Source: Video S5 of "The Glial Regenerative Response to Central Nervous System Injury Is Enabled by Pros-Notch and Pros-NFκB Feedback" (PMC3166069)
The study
The authors dissect the ventral nerve cord (VNC) from Drosophila larvae, stab it from the dorsal side into the neuropile (the bundles of CNS axons and their associated glia) with a fine tungsten needle, keep it in culture, and test how glia respond and which genes are involved.

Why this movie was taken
It shows a stabbed VNC from a larva carrying Notch-ts1, a temperature-sensitive allele used to reduce Notch function; stabbed wild-type VNCs are the comparison. Filming was at 30°C. G9-GFP, a protein-trap line, labels all CNS axons; DsRed driven by repoGAL4 labels all glia except midline glia. Three panels show the same view: left, merge (axons green, glia magenta); middle, axon GFP in grey; right, glial DsRed in grey. Confocal, longitudinal view; anterior is probably up, as stated for the companion movies. The printed clock gives hours after stabbing, 7 h to 17 h, 11 frames, so about 1 h apart. The stabbing itself is not shown. No scale bar.

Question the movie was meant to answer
How do the wounded axonal neuropile and the glia look over time after stabbing when Notch function is reduced?

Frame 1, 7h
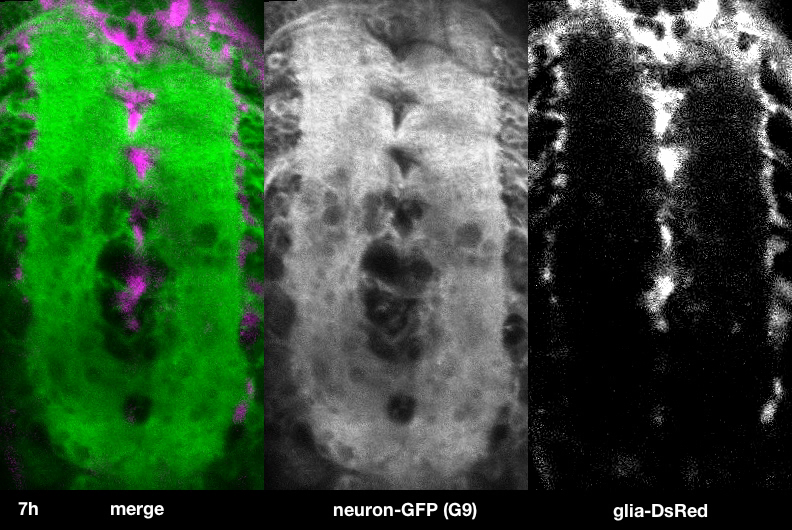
This is the larval ventral nerve cord, in which axons and synapses are bundled into a central neuropile, with neuronal cell bodies in the cortex outside it. Neuropile glia (ensheathing and astrocyte-like) line and infiltrate the neuropile, insulate it, support synapses and clear debris. In other work, injured Drosophila neuropile develops vacuoles, and glia engulf debris and can divide; Notch helps keep some of these glia able to divide. Reducing Notch at 30°C therefore tests whether the wound can be contained and repaired without it.

At 7 h the neuropile is already damaged. G9-GFP axons still form two continuous longitudinal halves, but a cluster of large axon-free cavities crossed by thin GFP strands interrupts the midline region, most likely the stab site with vacuoles, and smaller round holes lie in nearby neuropile. The sharp triangular midline gaps further anterior are filled by DsRed-positive glia, so they are probably normal spaces between commissures. Glia also line the lateral neuropile borders, and some sit within the lesion, but much of its cavity space lacks DsRed. Whether those glia were recruited or were there already cannot be told from one frame, and the weak posterior DsRed may partly reflect the optical plane.

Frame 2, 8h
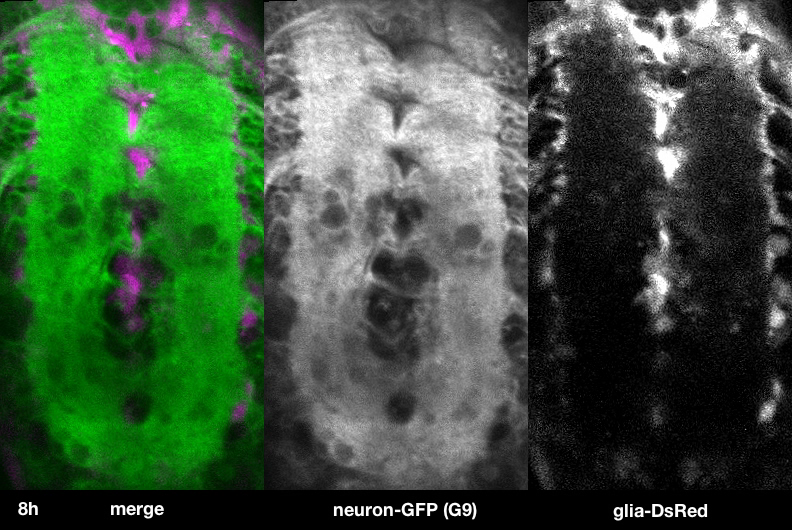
The wound is being remodelled rather than simply closing or spreading. Around the largest midline cavity, the axonal rim on one side has moved inward and now appears as curved GFP strands, so that cavity is narrower. Glia in the same place now occupy more of the space: DsRed extends as a dimmer lobe from the bright midline glia into the part of the cavity that looked empty at 7 h. DsRed is somewhat brighter across the whole field, but this lobe is local, so a glial process or cell body has probably spread or shifted into the gap. Nothing here shows division.

Elsewhere, a round vacuole in the lateral neuropile has become larger and more sharply outlined without obvious glial filling, consistent with continuing swelling or degeneration, although a small focal shift could contribute. The more posterior cavities persist, and the anterior intercommissural glia stay put. With Notch reduced, glia can therefore apparently still change shape at the lesion, while damage persists nearby.

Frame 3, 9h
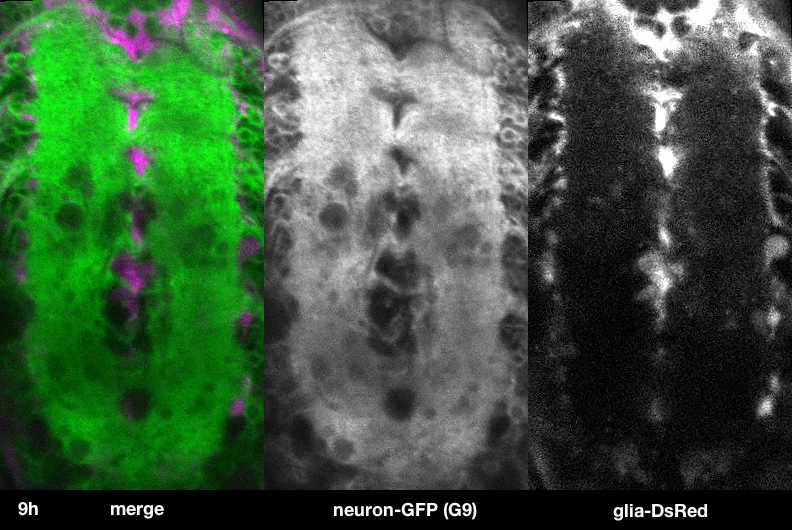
The glia at the lesion are changing shape rather than spreading much further, while the damaged midline narrows. The DsRed lobe at the anterior edge of the main cavity has brightened and rounded, but the core of the cluster and the lobe trailing behind it on the same side have dimmed, and the cluster as a whole covers no more space than at 8 h. A thin tail points posteriorly. This fits glia redistributing processes, perhaps to wrap or engulf debris, though uptake itself is not visible, and lobes alone do not show division.

The axon-free area of the main cavity shrinks by about a third. The next cavity back also shrinks, by about a sixth, and some of its fine GFP strands have thinned, probably through degeneration, clearance or being pulled aside. The uninjured intercommissural gaps narrow by about a fifth in the same hour, so part of this may be focal drift or a general tightening of the tissue. In the lateral neuropile, damage grows instead: one round vacuole is larger and a diffuse axon-poor patch has deepened just anterior to it, while the opposite vacuole has blurred. With Notch reduced, glia remain mobile in shape, but vacuolation beside the wound continues.

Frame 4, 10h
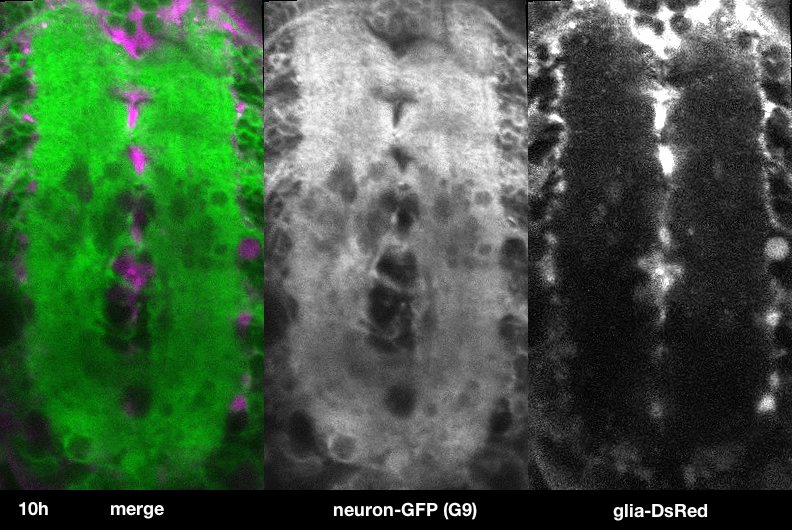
The neuropile beside the wound is becoming more subdivided. Where G9-GFP was fairly even beside the anterior end of the wound, many rounded, axon-poor patches now appear in both halves, extending forward almost to the second intercommissural gap. These are probably new or enlarging vacuoles, from swelling or degenerating neurites. The sharp lateral vacuole has meanwhile lost its outline among fainter patches, so it may have collapsed, merged or left the optical plane, and the total axon-poor area has hardly changed this hour. The uninjured midline gaps have narrowed by more than a third since 7 h, so a shift of the optical plane, or a general tightening of the tissue, probably contributes to what comes into view.

Glia at the midline have not followed the patches. The DsRed lobes stay in the same cavity, clearly dimmer and no broader, which fits processes being withdrawn. Faint DsRed does overlap one axon-poor patch and a small spot appears in the opposite half, so a few glial bodies or processes may lie among the patches. With Notch reduced, the midline spreading seen earlier has paused, while the main cavities remain open.

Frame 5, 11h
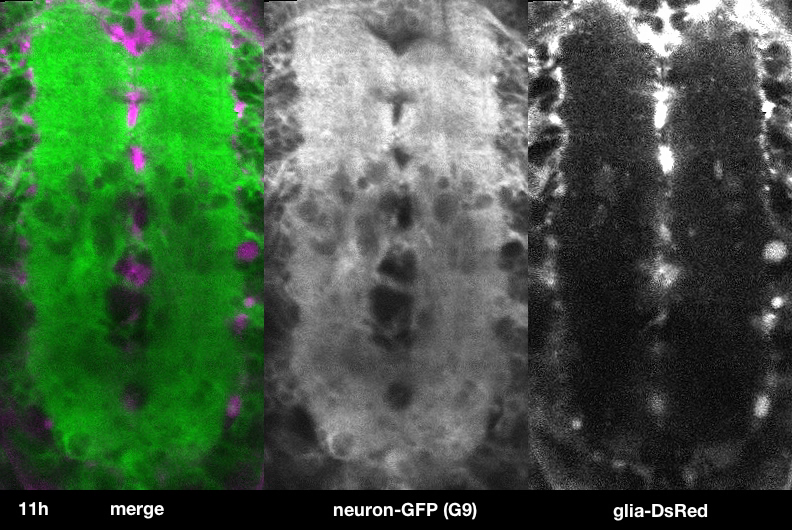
The main wound is consolidating into an emptier cavity rather than closing. The GFP strands and specks inside the larger posterior midline cavity at 10 h are mostly gone, leaving a smooth-edged space, while the axonal bridge separating it from the cavity in front persists. The loose fragments have probably disintegrated, been cleared or retracted into the rim. Glia have not replaced them: the midline DsRed cluster is more compact, with weaker side lobes, and its posterior tail is now only a short, curved piece. These glia have probably withdrawn processes, though some may have left the plane.

Glia at the lateral neuropile border also change. One, which had an elongated tail until 9 h, is now a compact bright sphere, and a second small bright body has appeared beside a glial cell further back. That body could be a rounded cell entering the plane or a daughter cell; frames an hour apart cannot tell.

Beside the anterior wound, several axon-poor patches are rounder and better defined, consistent with maturing vacuoles, but their total area has not grown. Faint DsRed overlaps at least one patch in each half, so a few may contain glia rather than being empty.

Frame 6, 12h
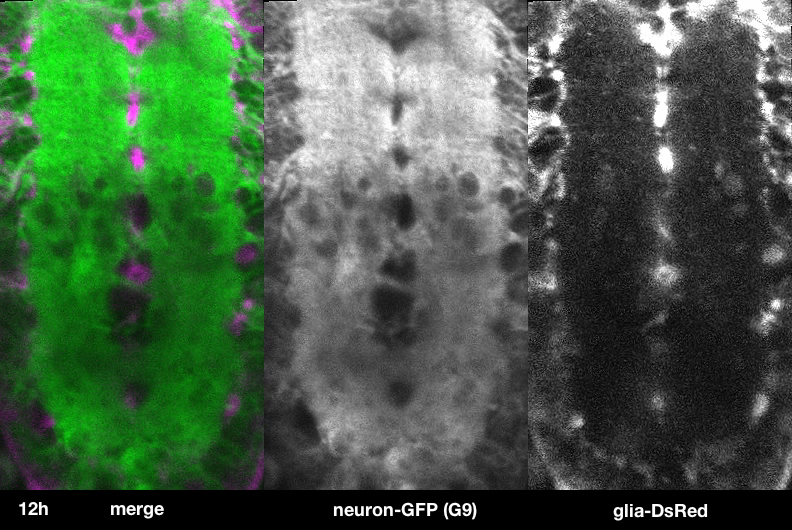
Some of the round axon-poor patches now look occupied by glia rather than empty. Beside the anterior wound, one patch in the lateral neuropile has become a sharply outlined disc in G9-GFP, and a rounded, dim DsRed signal fills the same spot, stronger than the faint haze there at 11 h. A brighter small DsRed sliver remains separate on its midline side, and a second faint spot lies just posterior. In the opposite half, a fainter axon-poor patch also overlaps diffuse DsRed. These are probably glial cell bodies or swollen processes moving or enlarging within the neuropile, or glia enclosing vacuoles, although a slight focal shift could also bring them into view. In other work, injured neuropile glia extend projections that wrap and dissolve vacuoles (PMC5004445).

At the midline, repair has advanced little. The anterior cavity is now a smoother, emptier oval, the large posterior cavity and its axonal bridge persist, and the DsRed cluster has rounded up further, losing its side lobes. With Notch reduced, these glia remain present but are not filling the wound, and the cluster shows no division.

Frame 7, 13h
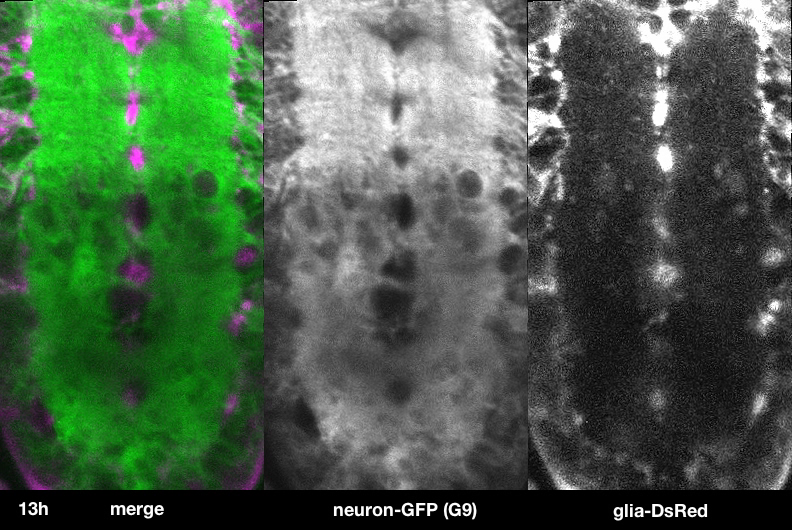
The lateral neuropile is still becoming more vacuolated, while the midline wound has almost stopped changing. Beside the anterior wound, the sharply outlined axon-free disc has enlarged by about 15%, and rounded DsRed still fills it, only slightly fainter than at 12 h. The DsRed and the axon-free space therefore persist together, which supports a swelling glial cell, or a vacuole lying within or overlapped by one, that is pushing axons aside. The diffuse DsRed over an axon-poor patch in the opposite half also persists. Several smaller patches nearer the midline have softened; they may be merging or drifting slightly out of the focal plane.

The midline cavities and the axonal bridge keep their shape, and the compact DsRed cluster neither spreads nor divides. At the posterolateral border, one glial spot has shrunk to a small remnant, by retraction, loss or movement out of plane. With Notch reduced, glia still show no sustained filling of the midline wound.

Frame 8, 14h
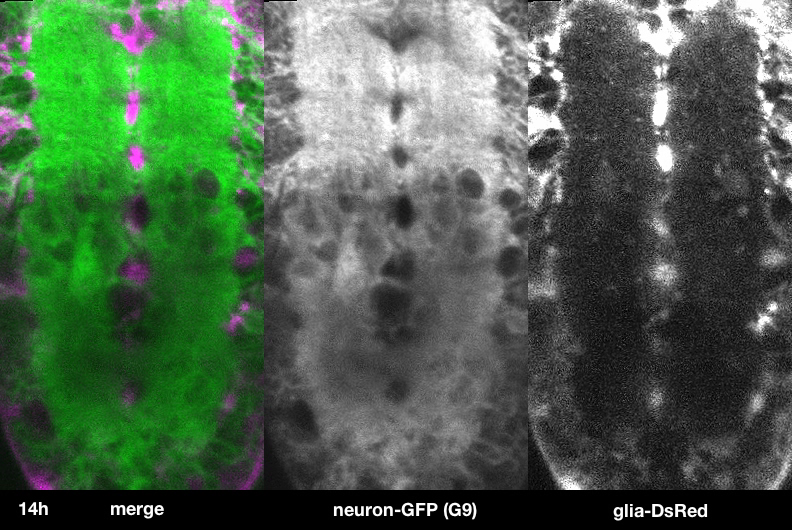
The axon-poor patches beside the anterior wound persist as discrete compartments, while the midline wound remains open. The large lateral disc has grown by about a quarter in G9-GFP, and diffuse DsRed still overlaps its interior, spread over the wider area. That fits one swelling glial cell, or a vacuole in or against a thinning one, rather than a vacuole with a distinct glial rim. A smaller round patch on its midline side is better outlined, and so are others in the opposite half, where a dark patch is slowly deepening; the softer look of these patches an hour ago was probably focal.

The midline cavities and axonal bridge change little, and the compact glial cluster still neither spreads nor divides. The curved DsRed piece behind it has dimmed slightly. At the posterior tip, more cell-body outlines replace axon signal, most likely a focal shift rather than new degeneration.

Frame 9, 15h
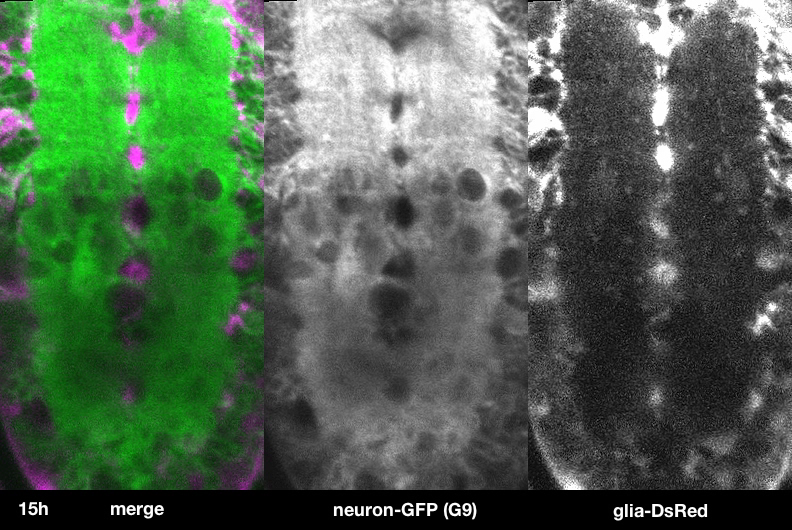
The lateral neuropile is still becoming more vacuolated, although the largest compartment has paused. Axon-poor area beside the wound is about a fifth larger than at 14 h, across both halves. In the half opposite the large lateral disc, a small patch that had been deepening for hours is now a dark, well-outlined disc in G9-GFP. No clear DsRed accumulates in it, so this is probably a vacuole swelling among damaged neurites, although a small focal shift could have sharpened it. The large disc keeps about the same size, and faint, diffuse DsRed still overlaps its interior, so glial material remains in or against it.

At the midline, the large posterior cavity looks smoother and rounder, and the axonal bridge in front of it still holds. The compact glial cluster stays in place without spreading or dividing. At the lateral border further back, a glial cell now has short splayed arms, so some glia can still change shape. With Notch reduced, glia survive at the lesion but are not closing it.

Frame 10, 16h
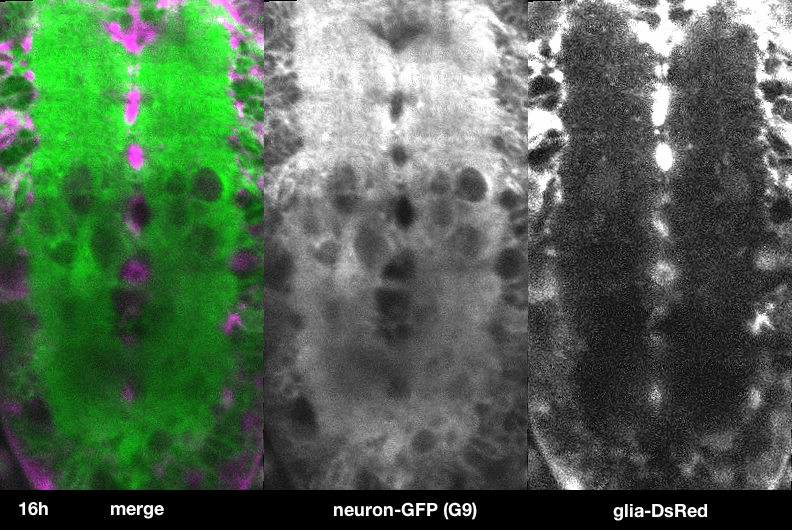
Vacuolation beside the wound continues to increase. In the half opposite the large lateral disc, two axon-poor areas have become broad, rounded compartments in G9-GFP: a faint patch next to the midline is now a large oval, and a group of small patches just anterior to the dark disc now reads as one larger space, still partly separated from that disc. The large disc itself is about 15% bigger. Neighbouring vacuoles have probably swollen or merged, squeezing the surviving axons into the strips between them. New round outlines at the posterior tip suggest some focal shift, but the intercommissural gaps hold their size this hour, so focus is unlikely to explain everything.

The compartments are not all alike. The large oval by the midline lacks DsRed, so it is probably a vacuole or swollen neurite space. Faint DsRed still overlaps the anterior compartment and the large disc, so glial material may lie in or against those. The midline glial cluster stays compact, without division. The posterior cavity is smaller and squarer behind its intact axonal bridge, but remains open.

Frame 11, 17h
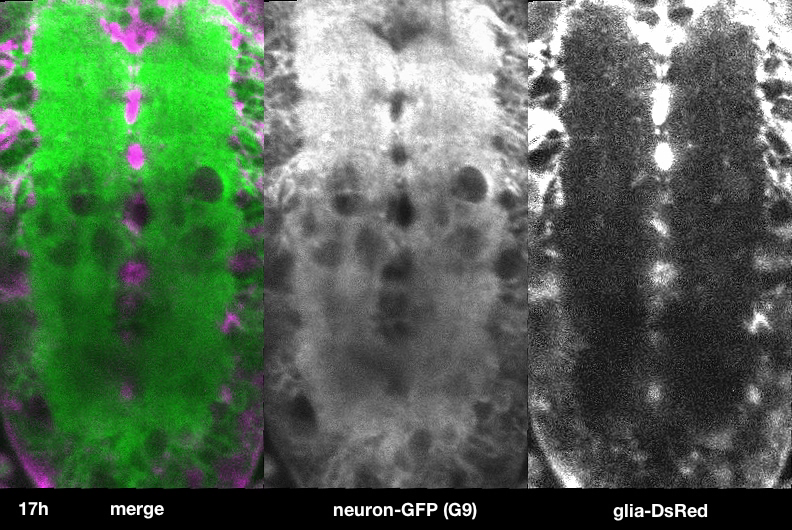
The injured neuropile ends the movie vacuolated and unrepaired on its lateral sides, while the midline cavities keep shrinking. The large lateral disc is still enlarging and now covers about 1.8 times its 12 h area, with faint, diffuse DsRed still inside. In the opposite half, a thin G9-GFP strand clearly separates the dark disc from the fainter patch anterior to it, so those remain two compartments, and the large oval by the midline persists at about the same size. The small patch on the midline side of the large disc has faded. Total axon-poor area beside the wound is more than twice that at 7 h.

At the midline, the posterior cavity is greyer, about a fifth smaller and less sharply edged. DsRed now extends into it from the compact cluster, and a short DsRed strip has appeared just behind the second intercommissural gap. Glial processes may be entering or extending, but a focal shift is as likely after one frame. The cluster shows no division. Over these 10 h with Notch reduced, glia changed shape repeatedly but never produced sustained filling of the wound. Attributing that outcome to Notch requires comparison with stabbed wild-type cords.

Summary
The larval VNC bundles axons into a neuropile lined and infiltrated by glia, which in other work wrap and dissolve injury vacuoles and divide (PMC5004445). Here Notch function was reduced. At 7 h, the midline neuropile already contained large axon-free cavities, with round holes in the lateral neuropile. At 8 h, DsRed lobes extended into the anterior part of the main cavity, so these glia probably extended processes. They reshaped at 9 h, dimmed from 10 h, and by 12 h had rounded into a compact cluster. Strands in the larger posterior cavity had mostly gone by 11 h. The midline cavities lost about two thirds of their combined area by 17 h, but uninjured intercommissural gaps narrowed by a similar fraction, so this need not be repair. Lateral vacuolation did the opposite: axon-poor area more than doubled between 7 and 17 h. One lateral disc grew about 1.8-fold from 12 to 17 h, and faint DsRed overlapped its interior throughout.

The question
The movie answers this partly. With Notch reduced, the neuropile became more vacuolated (7, 10, 12, 15 and 17 h), while midline cavities contracted without sustained glial filling. Glia survived and changed shape, both at the lesion (8–12 h) and at the lateral border, where some rounded up by 11 h and one had splayed arms by 15 h. No division is clear; a second bright body beside a border glial cell at 11 h is ambiguous. The companion wild-type movies help. One filmed from 6 to 20 h also has lateral vacuoles, so vacuoles are not unique to reduced Notch. There they fall to about a third of their early area by 15–16 h, after glia ring some of them, and glia end as regular midline clusters. Its midline wound contracts by about as much as here. Persistent lateral vacuolation is therefore the clearest difference. Another wild-type cord still has an open wound and vacuoles at 13 h, so individuals vary. Single specimens, one plane, hourly frames and focal drift prevent a firm causal claim; replicates and unstabbed Notch-ts1 cords at 30°C are needed.

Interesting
1. Lateral compartments stop near the second intercommissural gap in both halves. Vacuoles in the longer wild-type movie also stop at a sharp anterior limit, so the limit probably does not depend on Notch. A segmental boundary, or the reach of the injury, may set it; that is a guess. Varying stab position and imaging whole volumes would test it.

2. G9-GFP behind that limit dims relative to anterior axons mainly between 8 and 12 h in one half, from about 0.65 to 0.5 of the anterior level, then stays level. Axons there may be degenerating or losing tagged protein, but tilt and depth could contribute, and wild-type wounds also dim. Confidence is low to moderate; an independent axonal membrane marker and degeneration markers would help.

3. The lateral disc and a fainter patch in the opposite half both overlap diffuse DsRed from 11 h to 17 h, whereas the midline-side oval does not. Compartments may therefore be of two kinds: swollen glia, or vacuoles in or against them, and vacuoles without glia. The overlap is moderately secure but the cell identity is not; membrane-tagged single glia, a death reporter and electron microscopy could distinguish these.

